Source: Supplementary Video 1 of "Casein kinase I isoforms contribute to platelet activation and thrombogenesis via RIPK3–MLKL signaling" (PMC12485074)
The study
The authors use drugs that inhibit CK1, mainly longdaysin, to ask whether this kinase has a part in platelet responses. They work with human platelets and whole blood in vitro, and with living mice.

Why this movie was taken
It is the control (vehicle, DMSO, intraperitoneal, 30 min before anaesthesia) for a companion movie of a longdaysin-treated mouse. It is intravital epifluorescence video of a mesenteric arteriole (vessels chosen were 100–150 µm in diameter) in an anaesthetised young Swiss albino mouse. Circulating platelets are labelled with DyLight 488 anti-GPIbβ antibody (green). The exteriorised vessel was injured by filter paper soaked in 20% ferric chloride, laid on it for 3 min. Single panel, one field of view. Recording in this assay ran for 40 min or until blood flow stopped; no clock or scale bar is seen in the first and last frames, and the frame interval and playback speed are not given.

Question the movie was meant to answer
In a vehicle-treated mouse, what do the labelled platelets do in the arteriole after ferric chloride injury, where, and how does this change over time?

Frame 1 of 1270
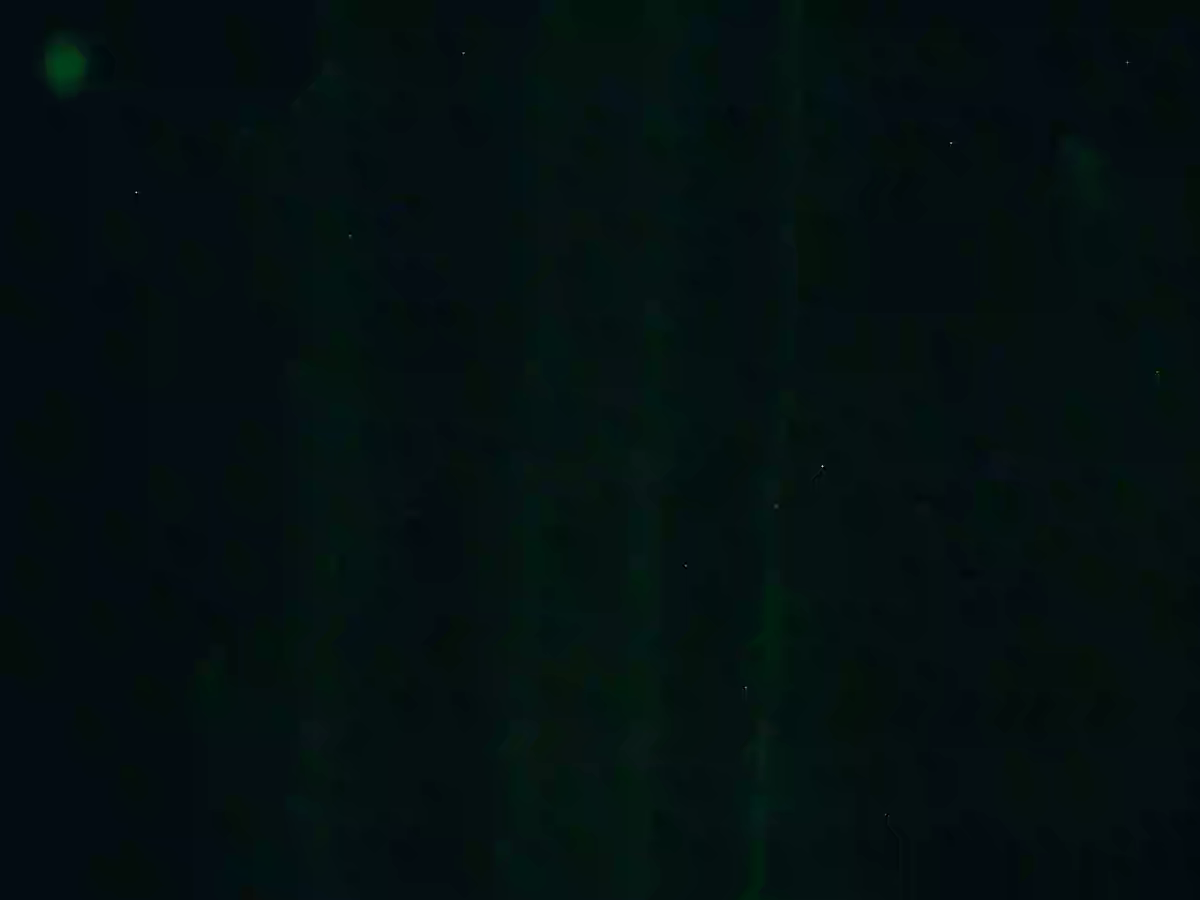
The system is a mesenteric arteriole in a living mouse, an endothelium-lined, muscle-wrapped tube in which platelets normally circulate without sticking. Endothelial nitric oxide and prostacyclin keep them quiet, and flowing red cells push them toward the wall, where they can sense damage. Here the anti-GPIbβ antibody marks platelets through the GPIb-IX-V complex, their receptor for von Willebrand factor, so the signal reports where platelets are, not whether they are activated. From other work, ferric chloride injures the endothelium through oxidation and red-cell damage. Platelets then tether through GPIb, activate through collagen receptors and thrombin, release ADP and thromboxane, and bind one another through integrin αIIbβ3. This vehicle-treated mouse shows that response with CK1 uninhibited, the baseline for longdaysin.

At present there is no evident platelet mass in the vessel region. Labelled material gives only faint streaks along the vessel axis, probably platelets blurred by flow together with weak signal along vessel walls; the arteriole cannot be told confidently from any companion venule. One compact bright spot lies well outside these streaks and is not clearly a thrombus. The state fits little or no accumulation so far, although a single frame cannot show flow, and without a clock the time since injury is unknown.

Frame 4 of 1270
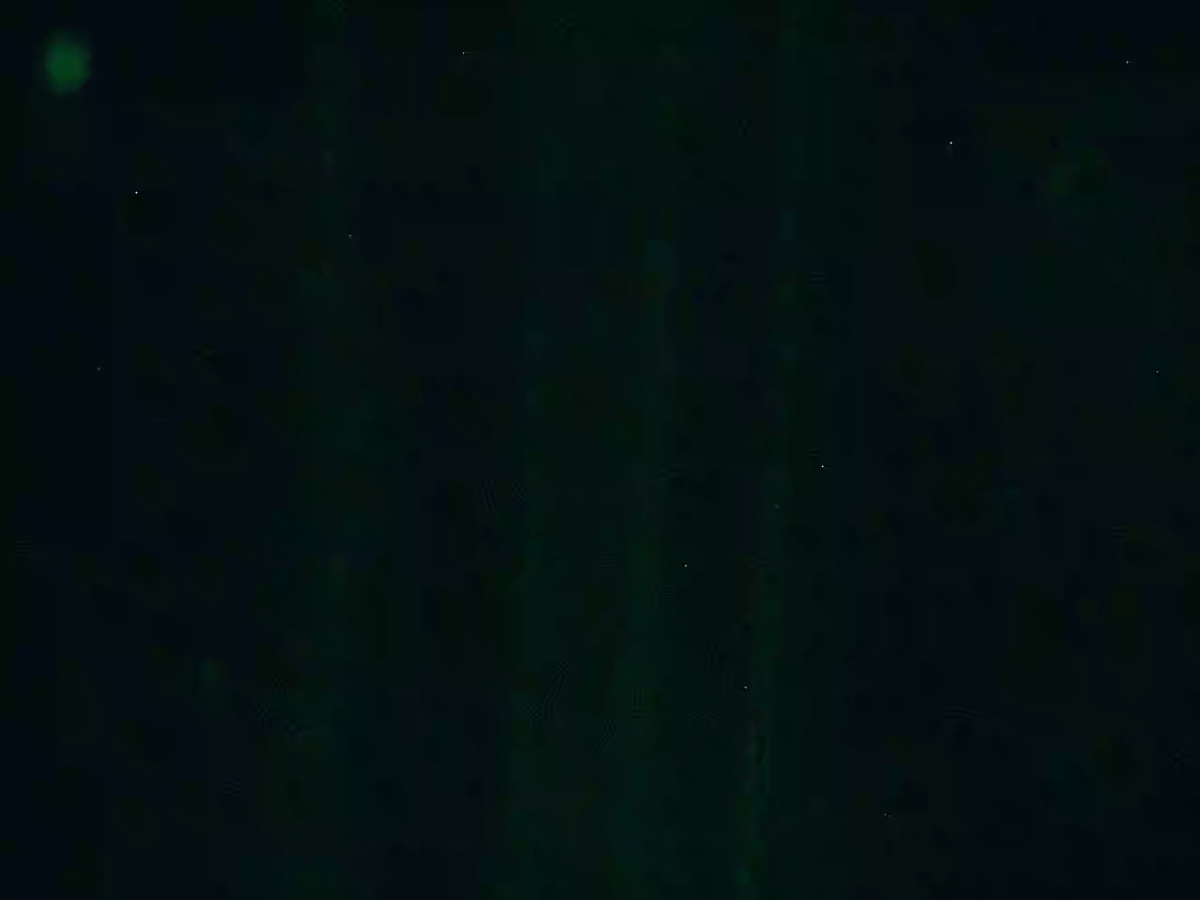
The platelets have not visibly changed their behaviour over these three frames: no labelled mass has formed on a vessel wall. Faint signal still runs in the same bands along the vessel axis, and its patchy shifts are no larger than compression noise in so dim a recording, so they cannot be read as platelets tethering or letting go. Bands that hold their place while their fine texture varies would fit labelled platelets streaming past a fixed wall, but individual cells cannot be followed here, so flow is probable rather than shown.

The compact bright spot away from the bands keeps its place and size, so it is something stationary, perhaps labelled material stuck in the tissue or a small side vessel, and it is not growing as a recruiting thrombus would. So short an interval says nothing yet about how quickly this vehicle-treated mouse responds to injury.

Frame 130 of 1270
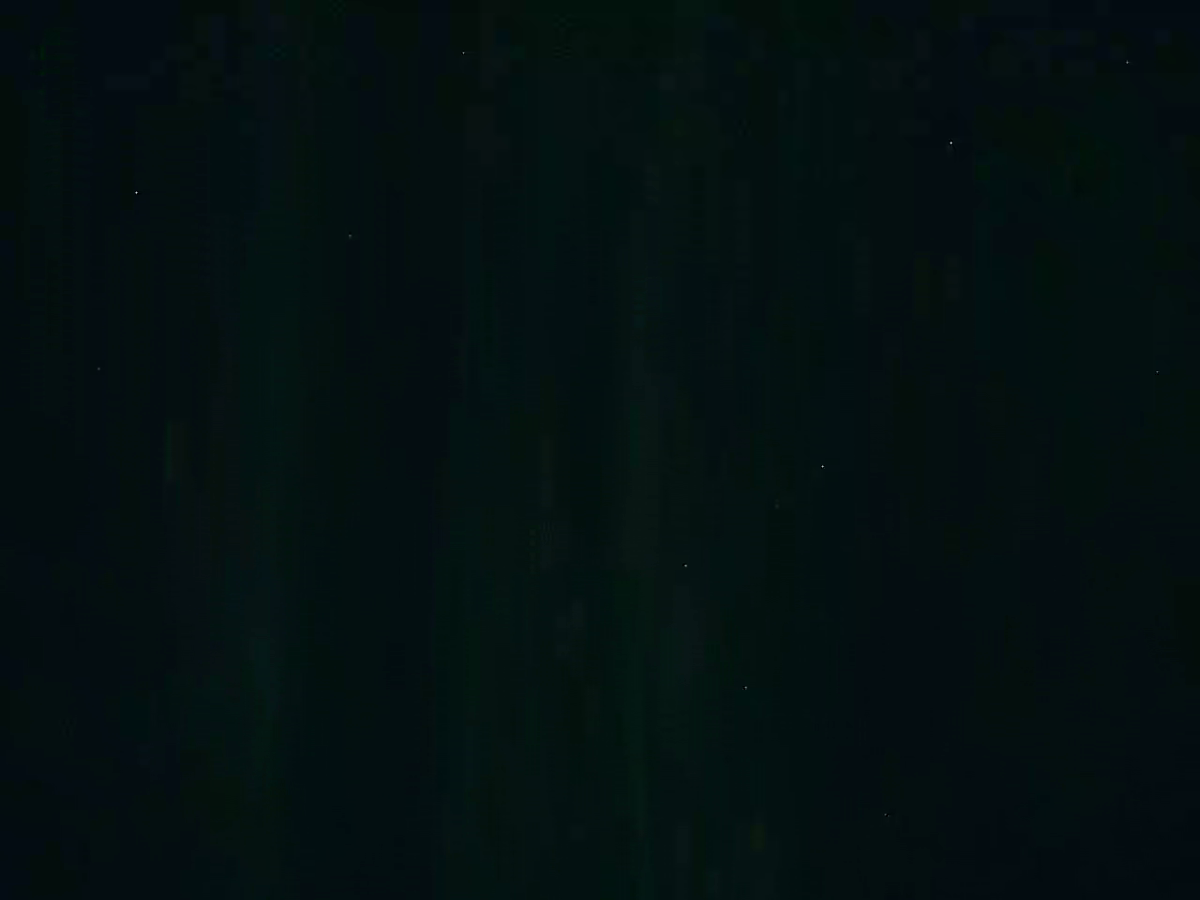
The platelets still have not built a thrombus: no dense labelled mass stands out from either vessel margin, and the anti-GPIbβ signal remains as weak axial bands. What changes is the stretch of vessel in view. Early in the interval the compact bright spot and a fainter patch across the vessel from it slide together along the vessel axis, keeping their spacing, and then both leave the view within a few frames. A short, narrow structure beyond the outer band is then seen about a quarter of the view's length away in the opposite sense, and keeps its new place. The tissue or stage has therefore probably moved, which fits my reading of the spot as material fixed in the tissue and argues against embolisation.

That move can also explain why some bands shift sideways and the thin outer one fades, without any change in arteriolar tone.

Slightly brighter patches then appear along two bands and hold their place for many frames. Cells in free flow would not do that, so a few platelets may be tethering to the wall, but the patches barely exceed background and compression can freeze such texture. Nothing here shows the ADP-, thromboxane- and thrombin-driven recruitment phase.

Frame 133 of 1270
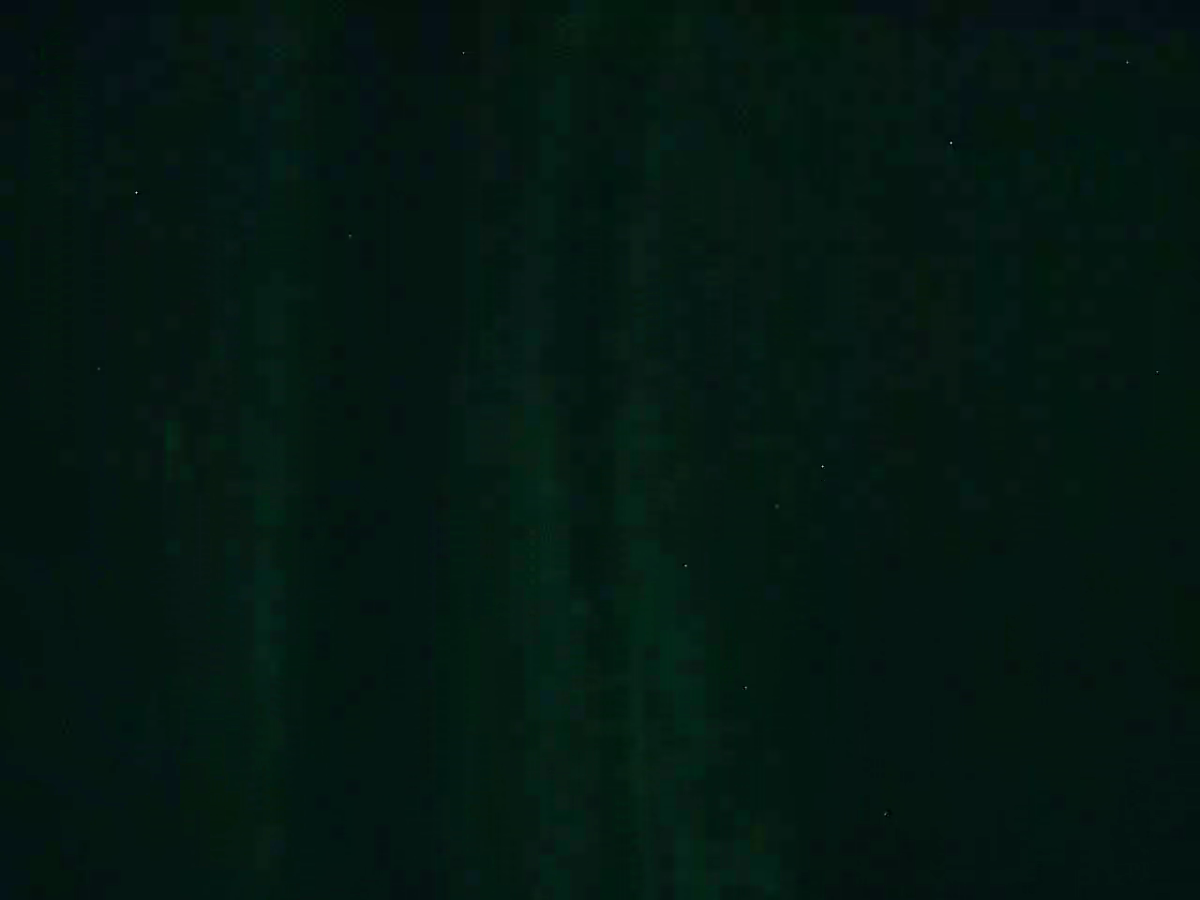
The platelets probably have not changed their behaviour here. The anti-GPIbβ signal rises within two or three frames along all the bands at once, and the tissue between and outside them brightens too. Platelets recruited by collagen, ADP and thrombin would gather at the injured wall and build up from there, not brighten the whole field in step, so a change in exposure, a cut or an image refresh explains this better.

The inner bands now look broader, and one fans out obliquely at one end. That could be labelled blood spread across a lumen or a side branch, or tissue that has shifted or changed focus. No compact aggregate projects from a margin.

The small patches I considered as possible tethered platelets now mostly merge into these smoother bands, which weakens that reading. One stretch along the outer band stays slightly brighter in much the same place, so sparse adhesion there remains possible but unproven.

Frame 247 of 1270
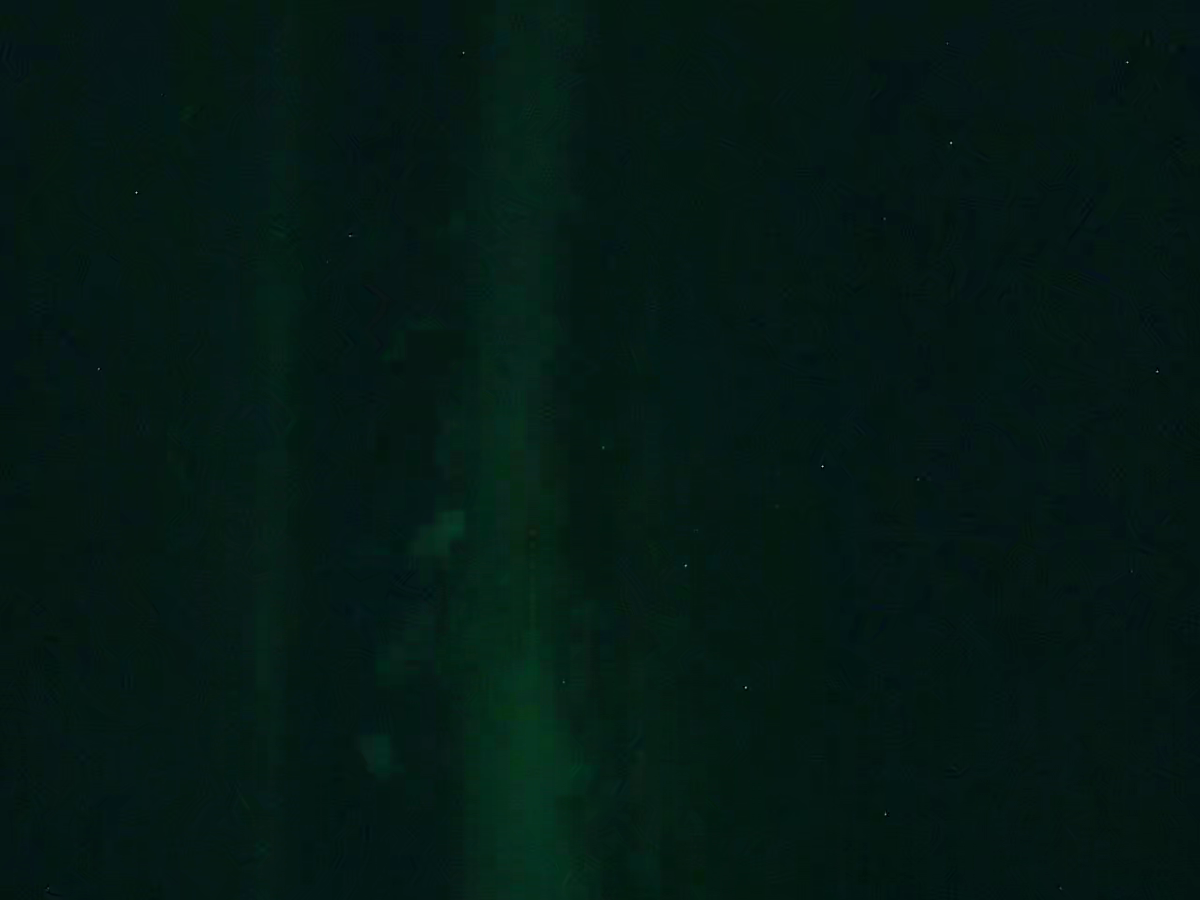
Platelets are probably now forming their first small aggregates, in the dark space beside the central strip, which may be the arteriolar lumen. In about the last fifteen frames a loose cluster of compact labelled patches appears there and stays in much the same area while its pieces brighten and rearrange. The patches stand out from their surroundings and look much larger than single platelets should. They could be clumps lightly tethered through GPIb or clumps passing in flow; no detachment is visible, and nothing spans the possible lumen.

Before that, the anti-GPIbβ signal in the central band rises gradually to between two and three times its starting strength above the dark space, forming a broad, continuous strip, strongest toward one end, and then levels off. The outer band does not gain and the neighbouring inner band fades late, so exposure alone cannot explain it. Platelets settling on injured wall could produce such a layer. However, the strip is smooth, has no clumps of its own, and straightens and shifts as it brightens, so tissue movement or refocusing onto a vessel filled with labelled blood fits at least as well.

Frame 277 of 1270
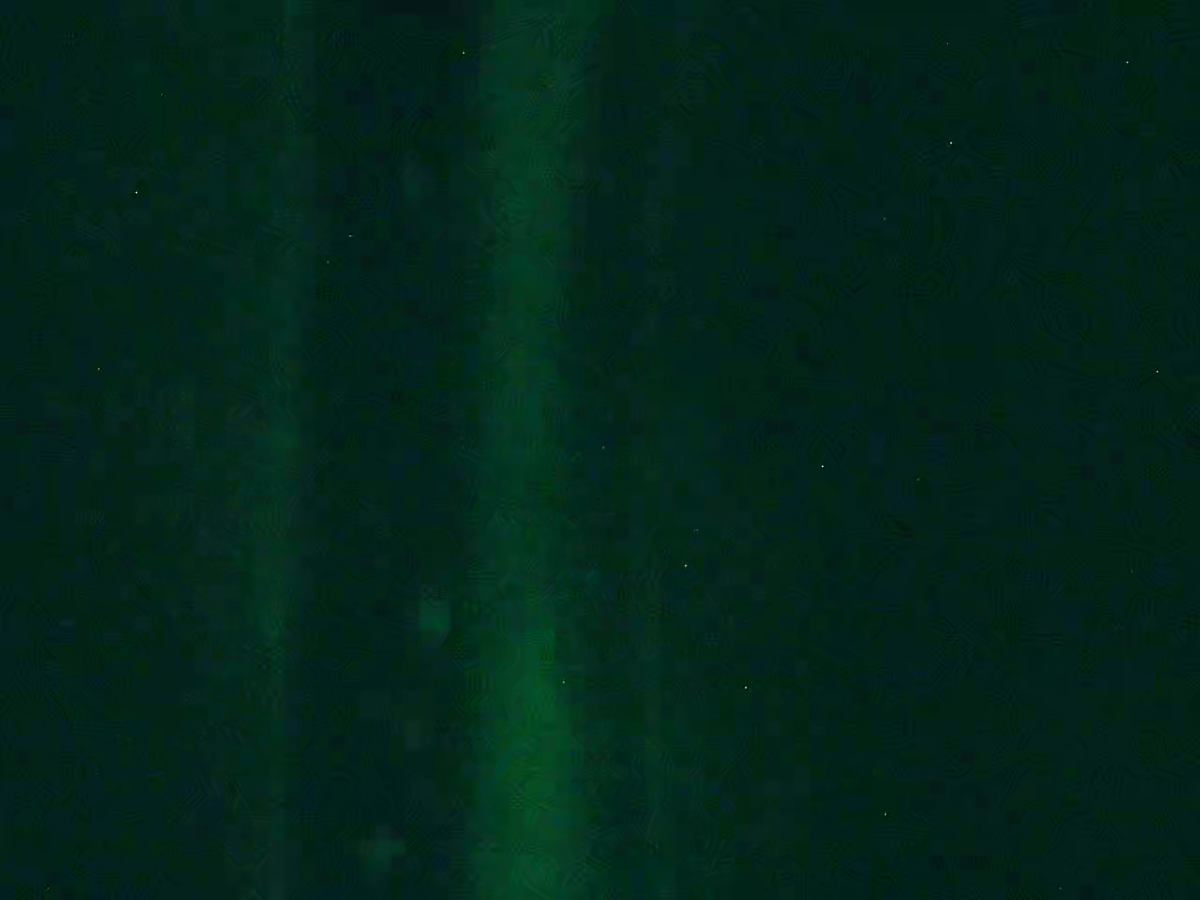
The platelets, probably as small aggregates, hold briefly beside the labelled strip without building a lasting mass, while the tissue or field slides along the vessel and back. Soon after the interval begins, the patches in the dark space and the strip's bright end shift the same way by about a third of the view's length. Clumps carried by flow would not bring the strip with them, so the first displacement of the patches is movement of the whole view, and it suggests that they were attached at that moment. They then fade while the view is displaced, so some of them may have been lost or gone out of focus.

Once the view has returned, a compact patch emerges close to the strip, near where the earlier ones lay, and keeps its place over several frames, with fainter patches nearby. It could be an earlier clump seen again or newly tethered platelets, held through GPIb and still-weak integrin bonds; compression could also hold it there.

The strip's apparent widening and narrowing belong to this slide, which brings a brighter stretch into view and takes it away again. Its late brightening comes with a brighter background. A steadily accumulating wall layer is therefore not shown, and no occlusion is visible.

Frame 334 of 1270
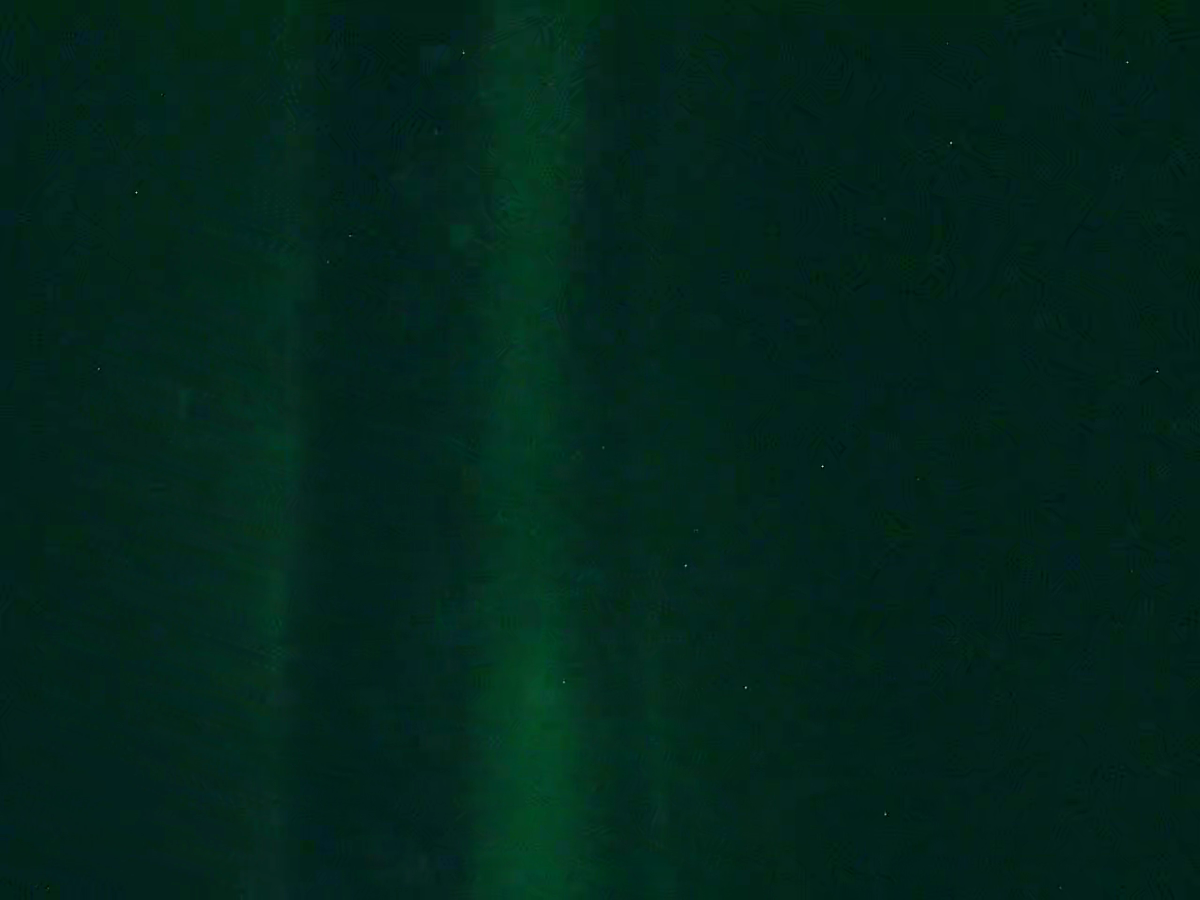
Platelets, probably as small clumps, keep attaching for short spells in the dark space beside the central strip, so adhesion is still too brief to build a thrombus. The spot next to the strip is occupied more than once: the patch there fades, a fainter one returns in the same place for some twenty frames, and a bright compact one shows there again near the end and is gone three frames later. Other patches show toward the strip's brighter end, and a compact one farther along the vessel lasts about ten frames. By the last frame a small new clump lies close to the strip.

Repeated use of one spot fits a damaged patch of wall that platelets tether to through GPIb and then leave, before released ADP and thromboxane can lock integrins and add more cells. Clumps passing by chance are also possible for the others, and compression makes weak patches uncertain. None can be followed, so flow direction and detachment remain unknown.

The strip holds its place and stays brightest at the same end without clear net gain, which further weakens the reading of a growing wall layer. If the dark space is lumen, red cells absorbing light probably keep it dim. Nothing blocks it.

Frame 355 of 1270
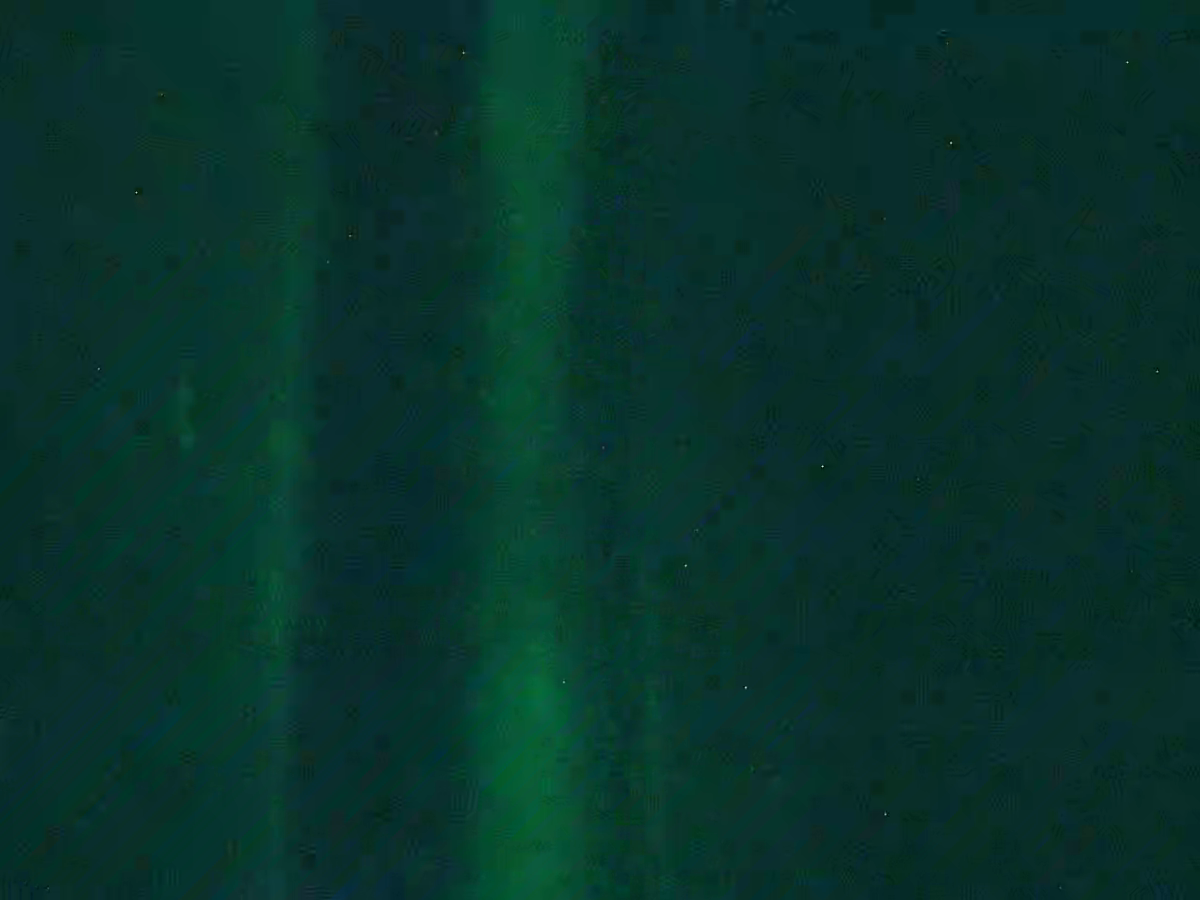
The platelets have not visibly recruited more cells into a thrombus. Anti-GPIbβ signal dips and then rises in the strip, the outer band and the surrounding tissue together, with a sharp lift at the end. Platelets recruited by ADP, thromboxane and thrombin would brighten the injured wall alone, so a change in exposure or an image refresh explains this better.

The small clump near the strip stays in place for several frames and then fades out while the field is dim, so release into flow cannot be told from loss of visibility. It has not returned at the brighter end of the interval, which favours a brief attachment, though no clump is seen leaving.

The short, narrow labelled structure beyond the outer band keeps its place throughout and becomes clear as the field brightens. It was already faintly visible before any clump formed and shows no growth of its own, so it is probably antibody or platelets fixed in the tissue or a small side vessel, useful as a landmark and not a new thrombus. The possible lumen remains dark and unblocked.

